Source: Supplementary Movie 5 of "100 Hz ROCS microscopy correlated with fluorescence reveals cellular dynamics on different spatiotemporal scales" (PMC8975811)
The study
The authors develop a fast, label-free laser-scattering microscope, combine it with fluorescence, and test it on several kinds of living cells.

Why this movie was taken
It is part of the cell cortex imaging. Two adjacent living MK6 macrophages are filmed; no drug or stimulus is mentioned. The cells express Lifeact-GFP (an actin label), but this single panel is the ROCS channel, not fluorescence. Colour is a false-colour scale of back-scattered laser light (dark = little, yellow-white = strong), so it is not specific to actin or any one molecule. Illumination is evanescent (TIR), so mainly the part of the cell near the coverslip is seen. The white boxes mark regions enlarged elsewhere: the smaller one appears to be ROI 2, in the contact region (about 3 by 4 µm), and the larger one ROI 3, in the cortex of one cell. Each image integrates 10 ms, recorded at 100 Hz; the printed clock runs 0.00 to 9.98 s over 500 frames, about 20 ms per frame, so frames may have been skipped or averaged (unsure). No scale bar.

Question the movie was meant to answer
What moves, where and how fast, in the cortex of two neighbouring macrophages and in the region between them?

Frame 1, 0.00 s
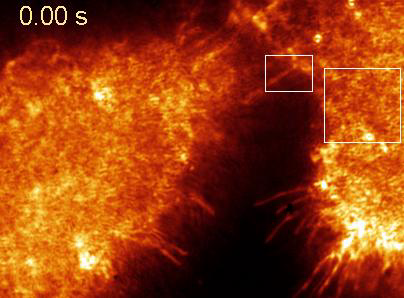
Two neighbouring macrophages lie flattened on glass, and the evanescent light picks out mainly their undersides: the ventral membrane, the actin cortex just behind it, and whatever organelles or adhesions come close to the coverslip. In macrophages generally, this cortex is a thin actin meshwork, remodelled over seconds by polymerization, crosslinking and myosin pulling, while vesicles and membrane jitter within milliseconds. Filopodia, thin protrusions built on actin bundles, probe the surroundings and can touch other cells. Recording without a stimulus asks how much of this motion is ongoing at rest, and at what speed.

At the start both cells are well spread, with a finely mottled cortex that probably reflects uneven meshwork, membrane and small organelles. Brighter clumps could be vesicles, adhesions or podosome-like actin; scattering alone cannot say. Both cells extend thin processes, probably filopodia or retraction fibres, toward the cell-free gap, and the right-hand cell has a dense set fanning from a strongly scattering margin. Most of these end without reaching the neighbour. Higher up the cells come closer, and in the smaller box a fine strand runs from the right-hand cell's edge toward the left-hand cell. It is a candidate contact, though whether it bridges them or merely lies between them is unresolved.

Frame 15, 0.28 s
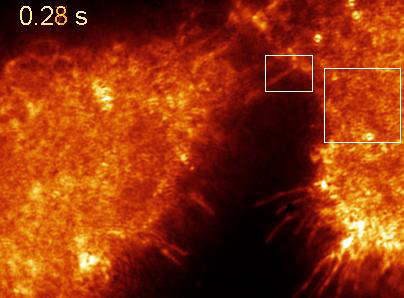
The two macrophages rearrange their cortical texture gradually, while their protrusions hold still. Most of the mottling carries over from one image to the next: the pattern stays about 93% alike after 20 ms and roughly 80–90% alike after 0.2–0.3 s, whereas the right cell's protrusions stay about 98% alike. The small loss within milliseconds may be vesicle and membrane jitter plus camera noise; the rest is slow enough for remodelling of the actin meshwork to contribute. In macrophages imaged this way, vesicles and small actin assemblies are not fully resolved and partly appear as speckle (PMC4964612), so the grains are not single objects.

Another change runs along the left cell's gap-facing margin. From about 0.1 s, a narrow line of scatterers becomes distinct there as the cortex just behind it dims. The ventral membrane may have lifted slightly out of the evanescent field, or material may have redistributed; intensity alone cannot separate these. Between the two groups of protrusions this margin already forms a dark, concave bay.

The thin processes on both cells and the candidate contact strand keep their positions. Filopodia typically extend at roughly 0.1 µm/s, about 0.03 µm here, so growth would barely register and cannot yet be excluded.

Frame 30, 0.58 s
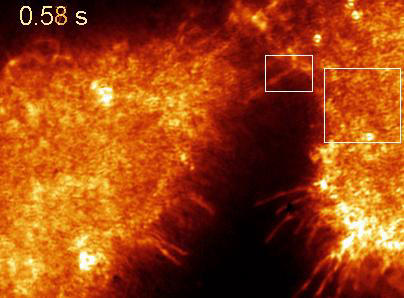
The left macrophage's thin edge becomes more visible in the bay between its two protrusion groups. The fringe there gains scattering over 0.3–0.6 s, more than the static protrusions of the right cell do, and at about 0.36–0.40 s a fine tongue runs from beneath the upper protrusion into the bay and vanishes again. Such a flash is too brief for a filopodium to grow and withdraw by actin assembly. A fold of thin membrane dipping into the evanescent field, or a flap brushing the glass, fits better, although scattering does not measure height.

The dim cortex behind the margin also regains scattering, so the margin line blends back into the mottling, and both cells, together with the right cell's protrusions, brighten by about 5%. That shared part is probably illumination or focus; the fringe and the tongue are local to this edge.

The protrusions on both cells and the candidate contact strand stay in place. Anchorage to the glass could hold them while the membrane beside them moves, but this is a guess.

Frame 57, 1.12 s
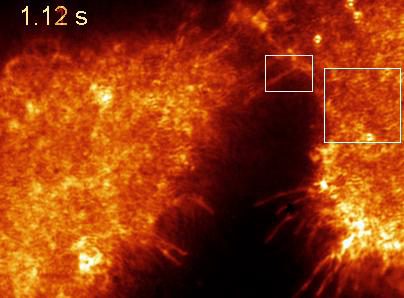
The left macrophage's bay, whose thin fringe stays lightly filled until about 1.0 s, begins to darken again toward 1.12 s, and its edge resolves between two groups of anchored-looking protrusions. At the fullest moment, around 0.8–1.0 s, the fringe covers roughly 1 µm² more than at the start. A fine arc becomes clearer meanwhile, running from the base of the upper protrusion back toward the cell body, while the cortical boundary at the back of the bay barely moves. In spread cells generally, tension pulls a free edge inward between adhesions, often along a curved actin bundle. That could explain this shape, but here the arc is more likely being unmasked as the surrounding membrane changes height than assembled or pulled in within half a second.

Both cells and the right cell's protrusions brighten until about 0.8 s and then dim together, so part of the dimming is shared illumination or focus; the arc's growing contrast is local. Protrusion tips and the candidate contact strand hold position on both sides, and the cortical mottling keeps evolving, including within the right cell.

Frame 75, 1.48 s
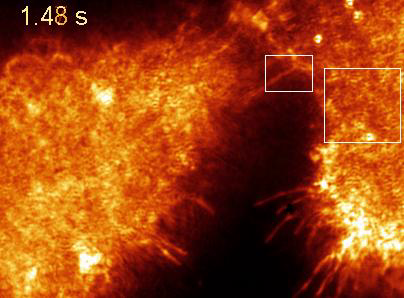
The left macrophage keeps adjusting how closely its edge lies to the glass, and the change now spreads along the margin instead of deepening the bay. The thin fringe above the upper protrusion darkens from about 1.3 s, leaving a second, shallower notch there. Under the arc, the back of the first bay partly regains scattering and the arc stands out less from its surroundings. Loss in one stretch and partial recovery in the next, within 0.4 s, fits local height fluctuations of a thin, tethered membrane better than steady myosin-driven retraction, and it weakens the reading of the bay as a tension-shaped edge.

The left cell's interior and clumps brighten, and so does part of the right cell's margin, so some of that gain may be shared illumination. A brighter knot on the lower protrusions stays in place, so no cargo transport is evident. The protrusions and candidate contact strand also hold position, while the cortical mottling keeps reshuffling.

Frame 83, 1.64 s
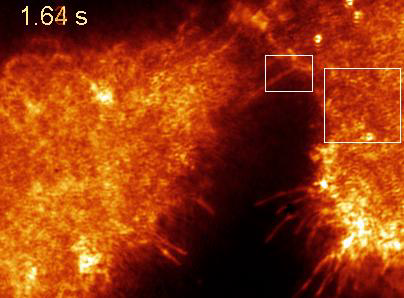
The left macrophage's ventral edge keeps changing while its protrusions stay fixed, and the two now look partly uncoupled. Above the upper protrusion the cortical boundary has drawn back by about 0.4 µm since 1.1 s, so the notch there joins the first bay into a more continuous dark margin. The arc at the protrusion's base is still clear at 1.50 s, then fades, leaving the outer shaft apparently isolated from the cell body. The shaft has probably not been severed; more likely its base has risen out of the evanescent field while the outer part stays close to the glass. The arc's short visibility does not show whether the structure itself is stable, because height alone could hide it.

Clumps in the left cell, the right cell's strongly scattering margin and its protrusions dim together, so some loss is shared illumination or focus. The right cell's cortex behind that margin has lost more since the start than its protrusions have, which points to a slow change of that cell's own. The candidate contact strand holds position, and the mottling in both cortices keeps evolving.

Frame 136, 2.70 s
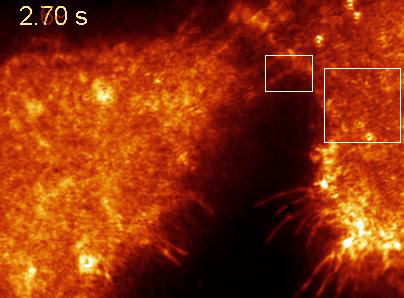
The left macrophage's upper protrusion remains joined to its cell: by about 2.0 s the fine arc again links its shaft to the cell body, along nearly the same path, and it persists to 2.70 s. This supports a lasting structure passing in and out of the evanescent field. The bay below it loses the last of its hazy fringe by about 2.3 s, and the margin above stays where it had drawn back, so the ventral membrane there probably remains raised.

In the right cell, within the larger box, a compact scatterer becomes distinct at about 2.3 s and by 2.6–2.8 s sits inside a faint ring roughly 0.7 µm across, while the cortex around it dims. A vesicle or small adhesion changing height would alter its interference pattern in this way, but its identity is unknown.

Deeper in the left cell, a diffuse scattering band strengthens below the upper clump around 2.0–2.3 s, then fades to a short streak. Undulation of the underside or regrouping of vesicles could produce this; directed transport is not evident. The clumps keep their positions, suggesting tethering or caging. The candidate contact strand weakens along its whole length but holds position.

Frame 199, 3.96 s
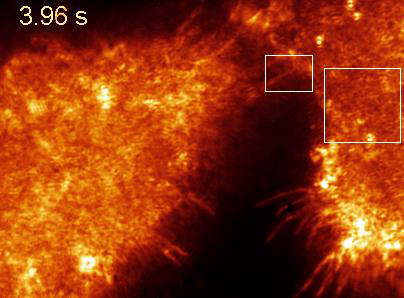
The left macrophage keeps its bay open, with the same outline between the two protrusion groups from 2.70 to 3.96 s. A faint haze crosses the bay at about 3.1–3.2 s and clears again, the kind of brief visit a thin sheet would make to the evanescent field, but scattering there stays far below that of the cortex and the arc keeps its path. Both cells and the right cell's protrusions dim together until about 3.4 s and then brighten, so this slow swing is mainly illumination or focus and not settling of the left cell.

The strand between the cells begins to change unevenly. Its inner segment, next to the right cell, loses contrast, while its outer segment holds or regains a little; no part moves sideways. The inner part may be rising from the glass or thinning.

Deeper in the left cell, the short streak disperses after about 3.1 s, while another strengthens beside the upper clump by 3.2 s and stays in place. Membrane undulation or vesicle regrouping could explain both. In the right cell the compact scatterer loses its ring by about 3.1 s and remains a steady spot.

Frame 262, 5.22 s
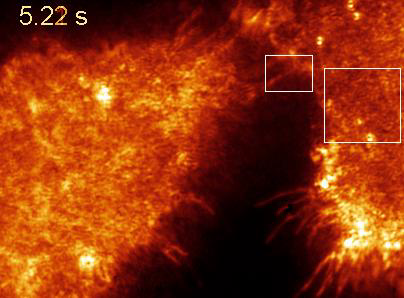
The left macrophage's edge barely changes: the bay stays dark between its two protrusion groups and the arc still joins the anchored-looking upper shaft. Everything brightens together to about 4.2–4.5 s and fades again by 5.2 s, including the right cell's margin and its static protrusions, by roughly 10–15%. A change shared by two cells and their adherent processes is most likely illumination or focus, so it should not be read as the left cell flexing.

Two changes stand out against that swing. The strand between the cells regains its starting contrast in the outer segment, while the inner segment next to the right cell falls to about 60% of its starting value, so by 5.22 s it no longer reads as a continuous bridge. The path has not shifted; the inner part has probably lifted or thinned. And the right cell's cortex in and around the larger box keeps losing scattering relative to that cell's protrusions, while its margin holds or gains, so the two parts of its underside are changing differently.

In the left cell, the streak beside the upper clump lengthens until about 4.4 s, then breaks into diffuse patches without clear transport. The clumps stay put, again suggesting tethering.

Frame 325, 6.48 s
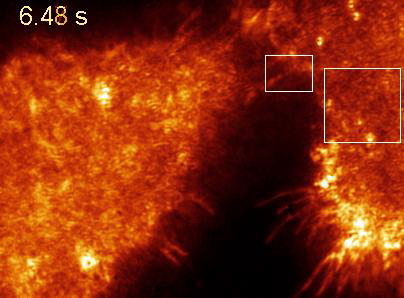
The left macrophage holds its edge steady: the notch between the two protrusion groups stays dark, the arc still joins the upper shaft to the cell body, and the cortical boundary above that shaft keeps its place to within about 0.1 µm. The thin sheet may have a preferred raised position, perhaps set by membrane tension between anchored points, though lasting absence of material there would look the same. The bases of the lower protrusions have dimmed, so their outer parts look detached; loss of contact with the evanescent field is more likely than severing.

Behind the upper margin, broad scattering patches gradually break into smaller spots without moving together. Slight lifting of the ventral membrane or dispersal of submembrane material fits better than directed transport. The upper clump stays put but changes from compact to elongated, suggesting several scatterers shifting within a confined group.

The right cell's cortex now changes little relative to its protrusions, so its earlier dimming has levelled off. On its upper part, a compact spot has crept about 0.3 µm toward the interior since the start, roughly 0.05 µm/s, while protrusions have moved less than 0.1 µm. The outer part of the candidate contact strand stays distinct and the part next to the right cell stays faint.

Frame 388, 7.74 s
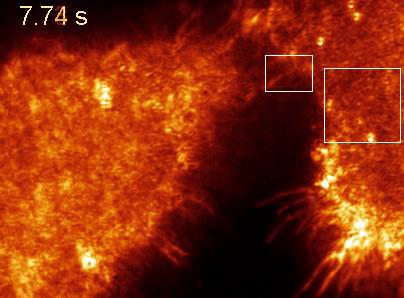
The left macrophage regroups scatterers behind its upper margin while the margin itself stays put. Over about a second, patches there gather into a loose, ring-like cluster, changing somewhat faster than the cortex farther in, while a diffuse patch deeper in the cell fades without visibly travelling there. Vesicles shifting within local cages or membrane undulation fit better than directed transport. The upper clump and a small near-edge spot hold position, which again suggests tethering.

The bay stays open. A faint veil strengthens just under the arc but remains far dimmer than the cortex, so the thin sheet may hover near the limit of the evanescent field. The lower protrusions are not wholly rigid: the upper one of the pair stays arched toward its neighbour near the bright knot, while their tips remain in place, as expected of flexible processes held at the far end.

The right cell's margin and protrusions barely change. Between the cells, the outer part of the candidate contact strand stays clear and the part next to the right cell stays faint, with no resolvable growth or retraction.

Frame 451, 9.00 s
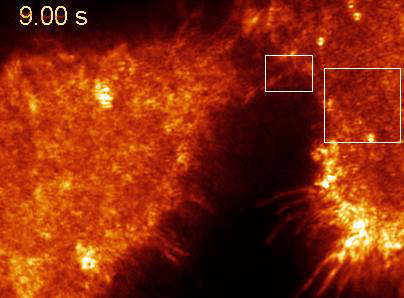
The left macrophage keeps the ring-like cluster behind its upper margin, with only gradual change: its pattern is still about 95% alike at 8.2–8.4 s and 90% at 9.00 s, no faster than the surrounding cortex. The brightness of its patches varies, so it looks more open at some moments than at others. A group of vesicles caged in the meshwork, or a relatively stable submembrane structure, could hold such a layout; scattering cannot say which. The near-edge spot and both large clumps stay put, so nothing here shows directed transport.

The bay stays open and the arc's inner part becomes less distinct, though the shaft remains anchored-looking; the bay has now been clear of its hazy fringe for more than six seconds. The lower protrusions straighten by about 8.6 s as the knot on them fades, and their bases again run into the cell body, so the pair had flexed or changed height without breaking.

The right cell's margin and protrusions hold steady, and the compact scatterer in its cortex weakens. The outer part of the candidate contact strand stays clear along the same path, while the part next to the right cell remains faint.

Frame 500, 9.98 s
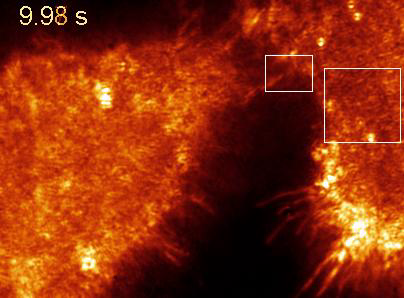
Both macrophages end the recording in a near-steady state: the cortical mottling keeps evolving over seconds, while the larger arrangement barely changes. In the left cell, the ring-like group of patches brightens and dims but keeps its place behind the upper margin, as do the near-edge spot and both large clumps. Their scatterers are therefore probably held within a confining meshwork or by membrane attachment. A weak band deeper in the cell comes and goes without travelling, so it is no evidence of transport. Both cells and the right cell's protrusions brighten slightly to about 9.7 s and fall back, again a shared change.

The bay stays open, and its arc and shaft remain in place, which supports a raised sheet held between fixed supports. The right cell's margin and protrusions are also unchanged. The candidate contact strand keeps its path to the end, but it has not kept its form: the outer part is as clear as at the start, while the part next to the right cell has only about 60% of its first contrast. The strand now looks more closely tied to the left cell's fringe than to the right cell's edge. Filopodia slower than about 0.02 µm/s could escape notice over this last second, and whether the strand physically joins the cells remains unresolved.

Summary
The two resting macrophages show several speeds of motion beside the glass. The cortical mottling changes gradually: about 93% of the pattern survives 20 ms, and roughly half is replaced in 2–4 s, with a small faster part that may be vesicle and membrane jitter or noise. Seconds-long turnover is compatible with remodelling of the actin meshwork, though the grains are not specific to actin. The protrusions and large clumps stay near their places for ten seconds, consistent with anchorage or caging. The left cell's edge has a concave bay between two protrusion groups from the start. Its thin fringe fills lightly at 0.3–1.0 s, when a tongue flashes across it for about 0.05 s, and is gone by about 2.3 s; the bay then stays open to 9.98 s. An arc at its border fades at 1.64 s and returns by 2.0 s along nearly the same path. A thin sheet moving through the evanescent field between fixed supports fits best, though scattering does not measure height.

The right cell changes more slowly but lastingly. Relative to its own static protrusions, its cortex loses about a fifth of its signal, mostly by 5 s, while its margin does not. Shared swings of 10–15%, with peaks near 0.8, 1.5 and 4.3 s, affect both cells and the protrusions and are probably illumination or focus.

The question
The movie answers this partly. The fastest clear local events are at the left cell's thin edge: the tongue at 0.36–0.40 s and the arc's fading and return within about 0.5 s. The boundary above the upper protrusion draws back about 0.4 µm between 1.1 and 1.6 s. Cortical patches regroup over about a second (6.5–7.7 s) and then persist. Between the cells, the candidate strand keeps its path, but its inner segment next to the right cell falls to about 60% of its starting contrast by 5.2 s and stays faint, while the outer segment dips at 2.7 s and recovers. In the enlarged companion movie of that region, strands fade and strengthen over tens of seconds, so ten seconds sample only part of such rearrangement. Growth there and physical contact remain unresolved. The right cell's protrusions shift by less than about 0.1 µm, which sets the limit for slow speeds.

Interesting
1. The strand loses its inner half while the outer half stays bright. The protrusion may be lifting from the glass or detaching near the right cell. I am fairly confident of the unequal fading, unsure of the cause. Two differently labelled cells, with membrane markers and height-sensitive imaging, could show which cell owns the strand and whether it bridges.

2. A compact spot on the right cell, above the larger box, creeps about 0.3 µm toward the interior by 6.5 s and 0.4 µm by the end, roughly 0.04 µm/s, and changes from round to two-lobed. Nearby spots and protrusions move 0.1 µm or less. Slow transport or cortical flow could carry it. I am fairly confident of the movement. Vesicle and actin labels, then microtubule or myosin inhibition, could separate these.

3. The right cell's cortex dims behind a persistently strong margin, perhaps because that underside lifts while the margin stays attached. Normalising to the protrusions makes shared illumination drift an unlikely sole cause; lifting and loss of scatterers remain open. Simultaneous Lifeact-GFP and membrane TIRF could separate them.

4. In the same cortex a compact scatterer appears at 2.3 s, wears a ring about 0.7 µm across at 2.6–2.8 s, then stays in place to the end. A vesicle or adhesion changing height could do this, but I hold that loosely. A vesicle marker with an adhesion marker would test it.

